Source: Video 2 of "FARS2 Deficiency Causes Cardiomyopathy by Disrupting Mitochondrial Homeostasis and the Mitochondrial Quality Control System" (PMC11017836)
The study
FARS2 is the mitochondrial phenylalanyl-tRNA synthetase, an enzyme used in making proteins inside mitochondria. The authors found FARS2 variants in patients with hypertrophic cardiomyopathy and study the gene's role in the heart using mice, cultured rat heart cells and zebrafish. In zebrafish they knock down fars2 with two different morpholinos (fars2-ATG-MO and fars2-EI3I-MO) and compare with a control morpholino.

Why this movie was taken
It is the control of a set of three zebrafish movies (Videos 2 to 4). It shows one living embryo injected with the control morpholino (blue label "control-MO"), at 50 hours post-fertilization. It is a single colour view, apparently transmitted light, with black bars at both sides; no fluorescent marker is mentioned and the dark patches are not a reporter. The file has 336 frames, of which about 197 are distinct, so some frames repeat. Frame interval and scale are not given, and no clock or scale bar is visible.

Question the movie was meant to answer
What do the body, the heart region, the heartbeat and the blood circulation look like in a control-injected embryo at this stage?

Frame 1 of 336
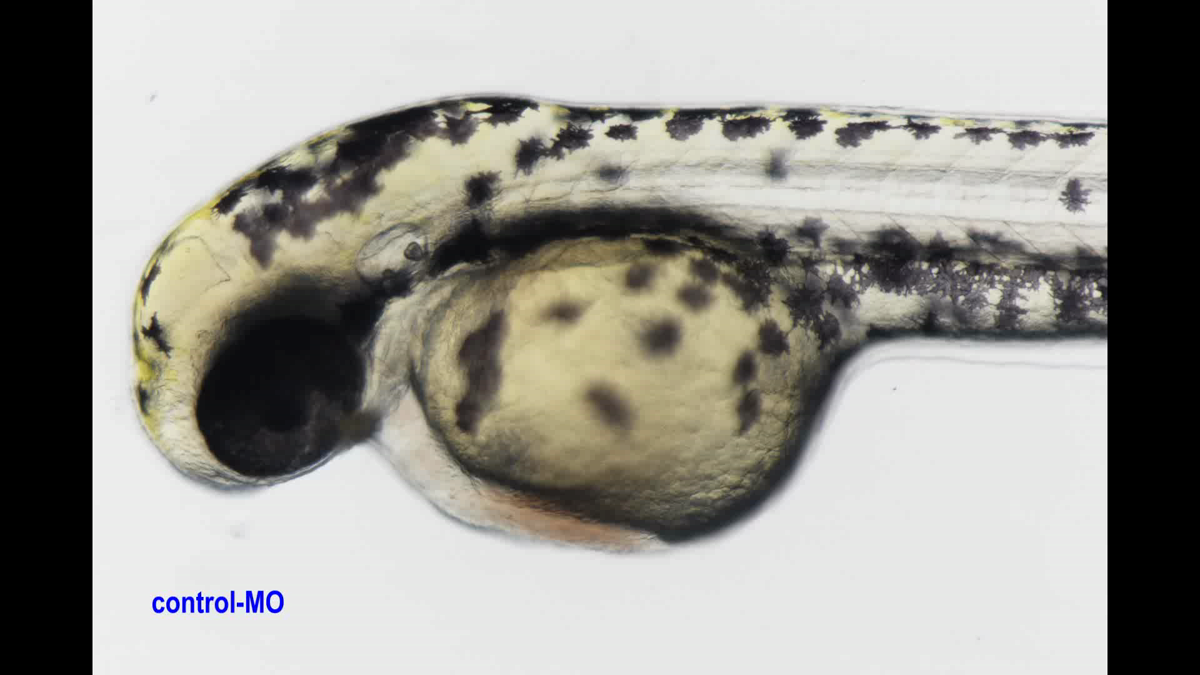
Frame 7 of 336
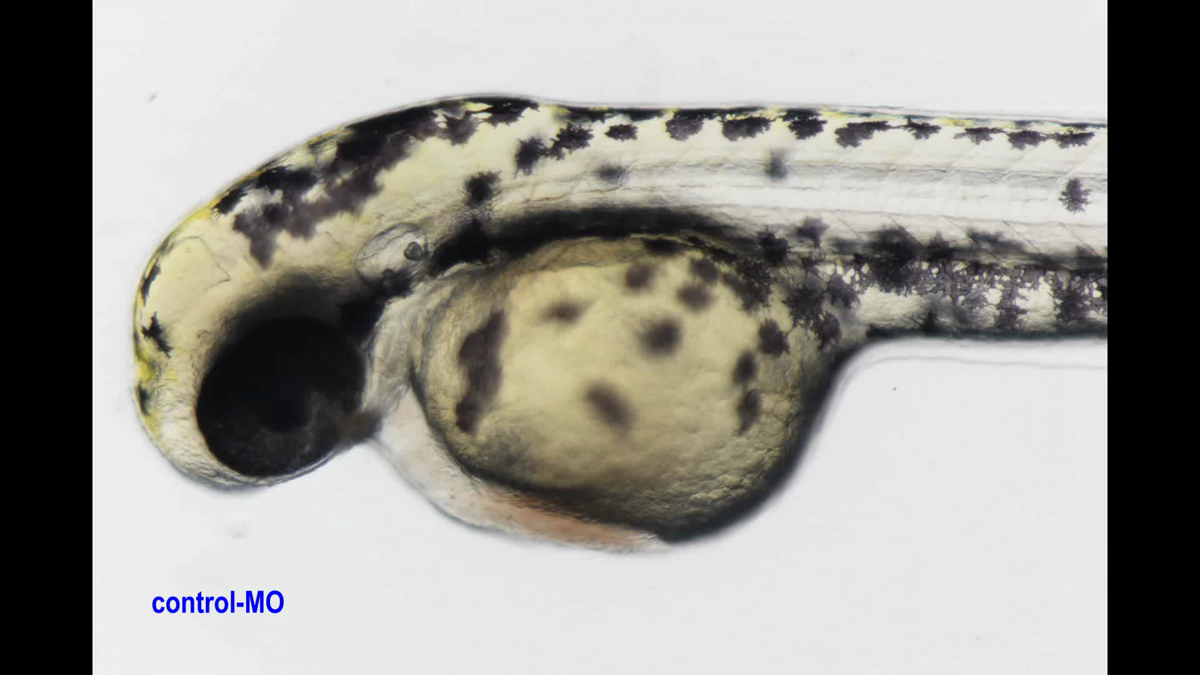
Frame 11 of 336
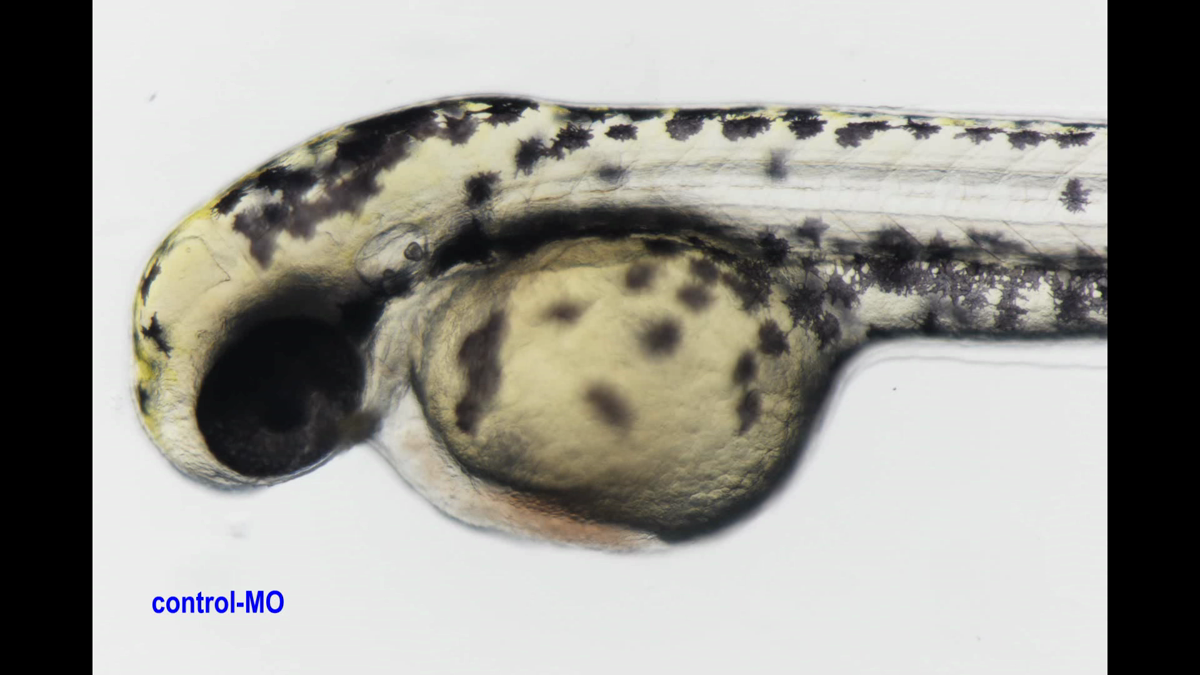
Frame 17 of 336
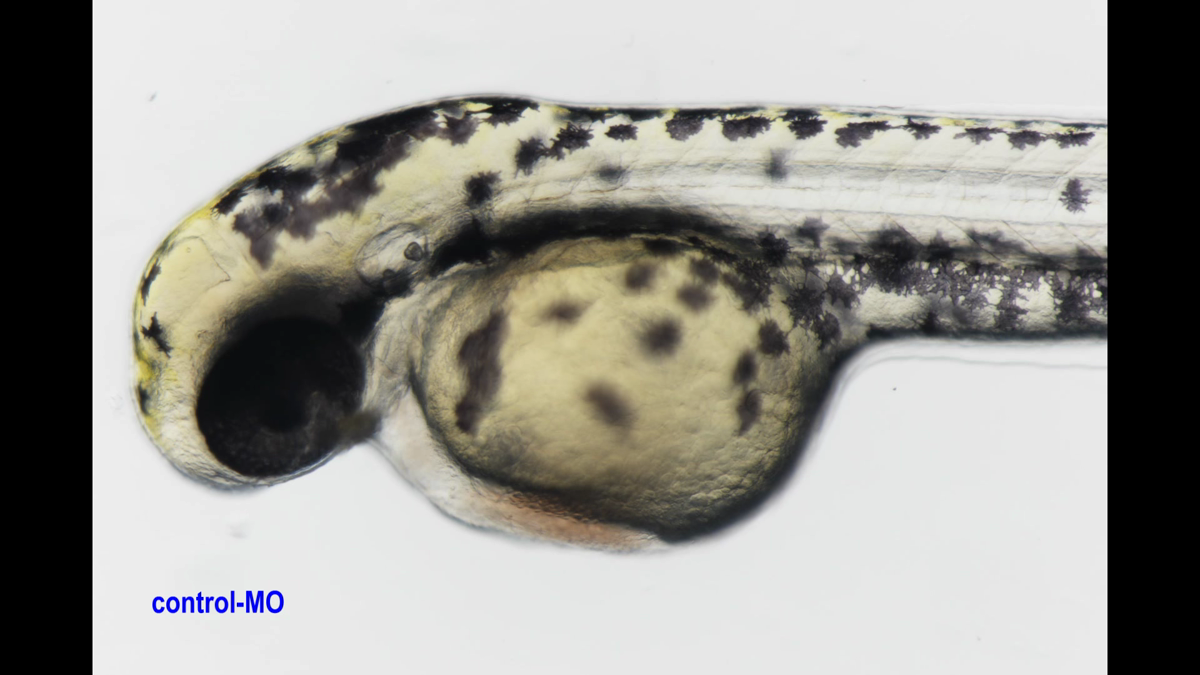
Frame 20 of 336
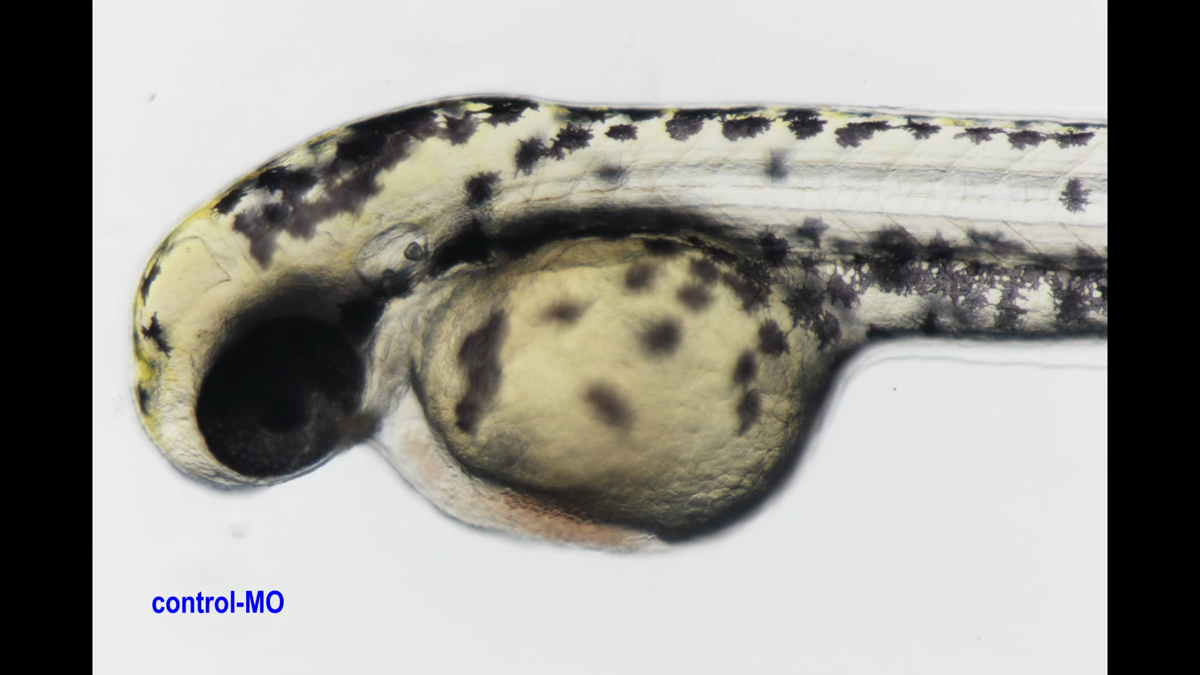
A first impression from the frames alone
Taking every second instant may rebuild one slow-motion heartbeat and favour the ~11-frame period over ~14. Seen: the embryo changes about every 6.2 frames, and similar heart states return after nine instants (about 56 frames). Nine instants in 56 frames fit four beats of about 14 frames or five of about 11.2. In both cases every second instant moves the beat by only about a ninth, so the nine instants can be re-sorted into one beat. Using the states in the notes, the order of starting frames 1, 14, 26, 39, 51, then 8, 20, 33, 45 and back to 57 gives: gill end full with yolk end faint; gill end full with yolk end clear; gill end fading with blood in the middle; gill end pale with yolk end full; both ends tinted; gill end full again. Inference: read forward (11.2 frames), atrial emptying coincides with ventricular filling, and ventricular emptying follows as the atrium refills. This needs no special assumption. Read backward (14 frames), the yolk end clears while the gill end is still pale, so blood would have to wait in the middle. That is possible but less simple. Known atrium-to-ventricle conduction could therefore settle what the earlier notes left open. The choice rests on faint tint and partly assumed chamber identity, so it is suggestive only.

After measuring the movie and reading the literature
Re-sorted heartbeat leans slower, with conflicting cues
This control zebrafish video shows only about two pictures per heartbeat; sorting the pictures rebuilds one slow-motion beat, and most but not all cues from the moving blood point to the slower of the two possible rates rather than the faster one first proposed.

The test that would settle this, a recording fast enough not to alias, cannot be run from the file, chamber identity has no marker, and one of three direction cues contradicts my reading. So this is a leaning, in one embryo.

The control heart was shown too slowly. The movie holds 54 real instants about 6.2 playback frames apart. The heart signal has one sharp line at 0.44 cycles per instant, with its second harmonic folded to 0.117. Two ordinary readings remain: about 14.2 frames per beat, or about 11.1 with the beat run the other way. The first reader's re-sorting idea works: ordering 53 instants by phase gives one smooth beat, and the redness signals exceed a shuffled-phase null.

The first reader preferred the faster reading because yolk-end emptying coincides with gill-end filling. With two antiphase chambers that coincidence exists in both directions. Measurement adds a third, middle pool. In the slow order, the yolk end empties as the middle reddens, and the gill end reddens about 0.25-0.30 of a beat later, in three of three colour measures over the whole movie, though clearly in the first half only in luminance. In the fast order this becomes gill end to middle to yolk end, which is backward if the strip is the inflow. A weaker cue agrees: the strip side of the yolk end empties slightly before its centre in two of three colour measures, as in the inflow-to-canal peristalsis described for zebrafish.

Against this, within the gill-end patch the tip leads the base by 0.06-0.08 of a beat in all three colour measures and both halves. That runs tipward only in the fast order, and I cannot explain it from this movie. Early hearts can also regurgitate. I therefore give the slow reading about 0.65 and the fast about 0.30: the preference for 11 frames is not supported, but it is not excluded.

Rate does not decide. At an assumed 30 frames/s the readings are about 127 and 162 bpm; published 48-hpf rate is 137 +/- 8, and the playback clock is undocumented.

One of two other zebrafish movies, ATG-MO, also gives a single aliased line; direction could not be tested in either. Judging 'slower heartbeat' by eye from these movies is therefore risky, though the paper's claim may be right. Its text passages, Figure 2, Figure S7 and supplementary Methods show no beat trace or frame rate. Folding and aliasing warnings are already known (PMC4776137; PMC7720908).

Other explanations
A) Fast alias, about 11.1 frames (first reader): about 0.30. For: the gill-blob gradient runs base to tip (robust); atrial emptying coincides with gill filling, though that holds in either direction; AV regurgitation exists in early hearts (20-30 hpf, diminishing by 40-50 hpf, PMC3751826), so middle blood during gill-end emptying is possible. Against: the middle pool then reddens while the gill end empties and the yolk end refills, so blood appears to move gill end to middle to yolk end.
B) Higher aliases (1.44 or more cycles per instant): about 0.01, several hundred bpm at ordinary playback rates; inference.
C) Sorting artefact or wrong folding: about 0.04. Against: second harmonic, smooth sequence, shuffle null.
D) Rate alone cannot decide: at an assumed 30 frames/s about 127 and 162 bpm; at 24 about 102 and 129; published 137 +/- 8 bpm at 48 hpf (PMC13262856).

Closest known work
Nearest, opened in passages: PMC4776137 finds the zebrafish beat period by back-projecting samples into one period under competing hypotheses. Same: period search by folding. Differs: high-frame-rate light sheet; no use of flow direction in the passages read.
PMC7720908 (opened, passages): stroboscopic zebrafish heart movies are subject to aliasing and their motion order cannot be trusted. Same problem; solved by coded illumination.
PMC3751826 (opened, passages): atrial peristalsis from inflow to AV canal, described in its 20-30 hpf section, and AV regurgitation; supplies the expected order.
PMC13262856 (opened, passages): 137 +/- 8 bpm at 48 hpf.
PMC6333808 (opened, passages): bright-field heart rate at 2 dpf; nothing on aliasing in the passages returned.
PMC7663609 (abstract only): equivalent and sub-Nyquist sampling.
Left as new: only the attempt to use blood-flow order to choose between aliases, in 1 embryo, with conflicting cues.

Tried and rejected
Irregular refresh gaps (8 frames at 119-127 and 269-277) to break the alias: no matching phase jump, so they look like display timing. Strip pulsation as a cue: at or below null beyond 148 px. Total redness: peak-to-peak only 0.011, not useful for the conservation test the first reader asked for. Fast-fall versus slow-rise asymmetry: ambiguous because chamber identity is open. Rate prior: clock unknown. ATG-MO luminance map: not interpretable. Atrial gradient in luminance: none. Drift is 0.13 px SD, too small to make the chamber signals.

